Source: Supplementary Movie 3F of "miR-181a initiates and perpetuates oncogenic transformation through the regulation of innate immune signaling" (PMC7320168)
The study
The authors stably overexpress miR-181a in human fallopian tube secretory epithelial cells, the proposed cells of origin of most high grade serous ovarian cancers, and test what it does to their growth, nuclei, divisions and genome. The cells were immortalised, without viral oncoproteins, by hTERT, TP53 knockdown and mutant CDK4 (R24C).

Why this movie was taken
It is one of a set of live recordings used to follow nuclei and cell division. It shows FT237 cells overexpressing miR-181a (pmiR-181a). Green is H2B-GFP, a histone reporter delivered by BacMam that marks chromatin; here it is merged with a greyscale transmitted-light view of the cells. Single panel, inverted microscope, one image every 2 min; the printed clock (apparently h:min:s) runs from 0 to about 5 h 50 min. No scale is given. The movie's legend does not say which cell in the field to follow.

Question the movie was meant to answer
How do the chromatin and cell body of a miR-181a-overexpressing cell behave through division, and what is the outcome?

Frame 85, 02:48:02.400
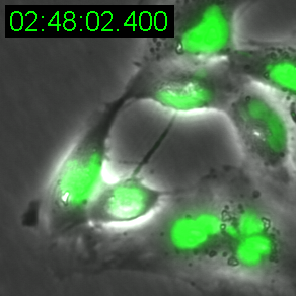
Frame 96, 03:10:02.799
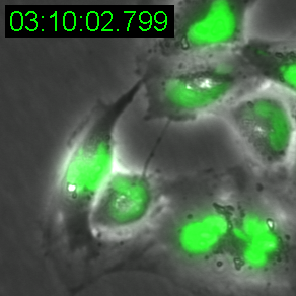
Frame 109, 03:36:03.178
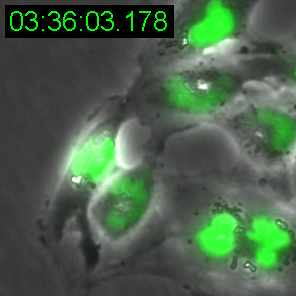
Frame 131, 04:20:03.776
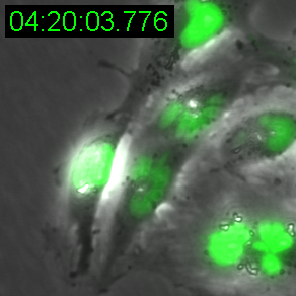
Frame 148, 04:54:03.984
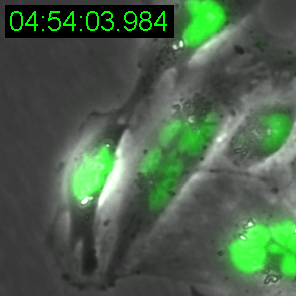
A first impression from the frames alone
Late re-merging follows the upper daughter's lamella growing along the bridge, rather than a simple early furrow regression. Seen: the furrow is deep by about 2:18. Both daughters respread and the bridge thins to a thread over about an hour, so cytokinesis looks nearly complete. The upper daughter's dark lamella then grows along that thread and reaches the lower daughter at about 3:28-3:36. The nuclei begin converging only from about 3:44 and end in what looks like one spindle-shaped body. Established: chromatin bridges can delay abscission, and regression is usually pictured as the furrow reopening. Inference: here the bridge may reopen from one side, with protruding cytoplasm widening it, so that the daughters zip together along it. The order lamella, contact, then nuclear convergence suggests the lamella is part of the failure and not a bystander. It could also be ordinary crawling over a bridge that was already open, or overlapping sisters.

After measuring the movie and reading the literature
Dividing cell's daughters rejoin along an uncut thread
In one filmed cell, two daughters that had almost separated stayed joined by a thin histone-marked (probably DNA) thread, and over an hour later the gap around it filled and the two nuclei came together, so that division appears to have failed late.

What is missing comes first: these files hold no membrane, midbody or cytoplasmic marker, so neither the absence of abscission nor the merging of the daughters, nor any role of the lamella, can be tested. Everything below is one cell of one; four other movies show no repeat.

This cell furrows deeply at 2:16-2:20, and its daughters respread far apart, joined by a thread. Over an hour later the gap fills and the nuclei come together. The paper uses the same cell as its 'failed cytokinesis' example in Fig. 3f, so the outcome is reported; the passages read do not describe the sequence.

The reader's order broadly holds. The upper daughter's ruffled edge enters the gap from about 3:00, at first as a broad front. Between 3:30 and 3:36 a dark wedge forms on the thread and reaches the lower daughter. Nuclear distance is flat near 126 px to frame 106, leaves its baseline at frame 115 (3:48), and closes at 2.5 px per frame until the nuclei touch by about 4:38, both moving.

Several measurements soften this. The upper nucleus moves about 6 px while the web forms. The lower side also contributes. Mean phase intensity does not detect the web, and its texture signal dips again at frame 112. A bright band lies between the two bodies until about frame 128, so contact may not be merging.

The histone-only movie adds something: signal lies on the thread axis in 8 of 8 time blocks from frame 82 to 124, still there after the gap is covered. In single frames it is patchy, and the line was fitted to the same data. The simplest reading, inferred, is that chromatin kept the bridge uncut and the bridge later regressed. Overlapping sisters remain possible.

Whether the lamella helps reopen the bridge is untested. An ordinary respreading cell over an open bridge would give the same order. In the one scrambled control cell, sisters touch without their nuclei converging, but that cell was not shown to have such a thread.

Regression with binucleation is an established end of unresolved chromatin bridges (the nearest paper opened; also), and very late regression during respreading is known in re-attached fibroblasts. A review reports that sisters moving together normally promotes abscission, which is against the lamella idea. What is left as new is the order of events in one cell, and a test: does blocking protrusion after furrowing lower binucleation in bridged divisions?

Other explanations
(a) Lamella as bystander: ordinary respreading covers the gap while the open bridge regresses for other reasons (about 50%, inside the best explanation). For: broad front until frame 105; respreading in the 1 control cell. Against: the last advance, frames 106-109, is on the thread.
(b) Overlapping or apposed separate sisters joined only by a chromatin or membrane tether (about 20%). For: no membrane label; bright band between the bodies at frames 116-128. Against: nuclei approach to touching, the band fades by frames 132-136, and the only clear bright boundary at the end is with the neighbour.
(c) Fusion of two already separated cells (about 3%). Against: thread not seen cut before contact.
(d) Thread signal is extrachromosomal H2B rather than DNA (minor; PMC6021368, abstract only). Against: it spans the long thread and meets a histone-bright spike on the lower nucleus.
(e) Imaging artefact (under 2%): merged and GFP versions agree; no splices.

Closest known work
Nearest opened: PMC12217976, which states that an unresolvable bridge ends in furrow regression with binucleation (citing Steigemann 2009, not opened) or in rupture. Same: chromatin bridge, late failure, two nuclei. Left as new: only the observed order in one cell, with a daughter's lamella reaching the other along the histone-marked thread before the nuclei converge strongly.
PMC5192180 (opened): live scoring of binucleation when DNA or Lap2beta bridges lie in the furrow; no lamella in the passages read.
PMC6702736 (opened): detached fibroblasts with an uncut bridge, some becoming binucleate by very late regression after re-adhesion; no chromatin bridge in the passages read.
PMC9730121 (opened): review; cells moving towards each other relax the bridge and promote abscission, which is against the lamella idea; blebbistatin gives late regression and profilin loss unstable bridges.
PMC5438690 (opened, a check, no passage matched). PMC6021368, PMC4571092 (not opened, abstracts only). The searches cover titles and abstracts and cannot exclude a closer description.

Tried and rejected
Kymograph on the nuclear centroid axis misses the thread because the bridge is offset; replaced by a line fitted to the H2B ridge. Single-frame thread continuity was too weak (14-60% of rows), so block averages were used. Mean phase intensity did not detect the web. Nuclear segmentation after frame 168 was discarded. Early furrow regression rejected. Repeats sought in 3B, 3D, 3H and 1A: 3B sisters keep a bright gap and later part; 3D and 3H daughters spread apart without clear re-merging; 1A daughters touch without nuclear convergence. These are chosen examples, not a frequency test, and none was shown to have a comparable long thread.

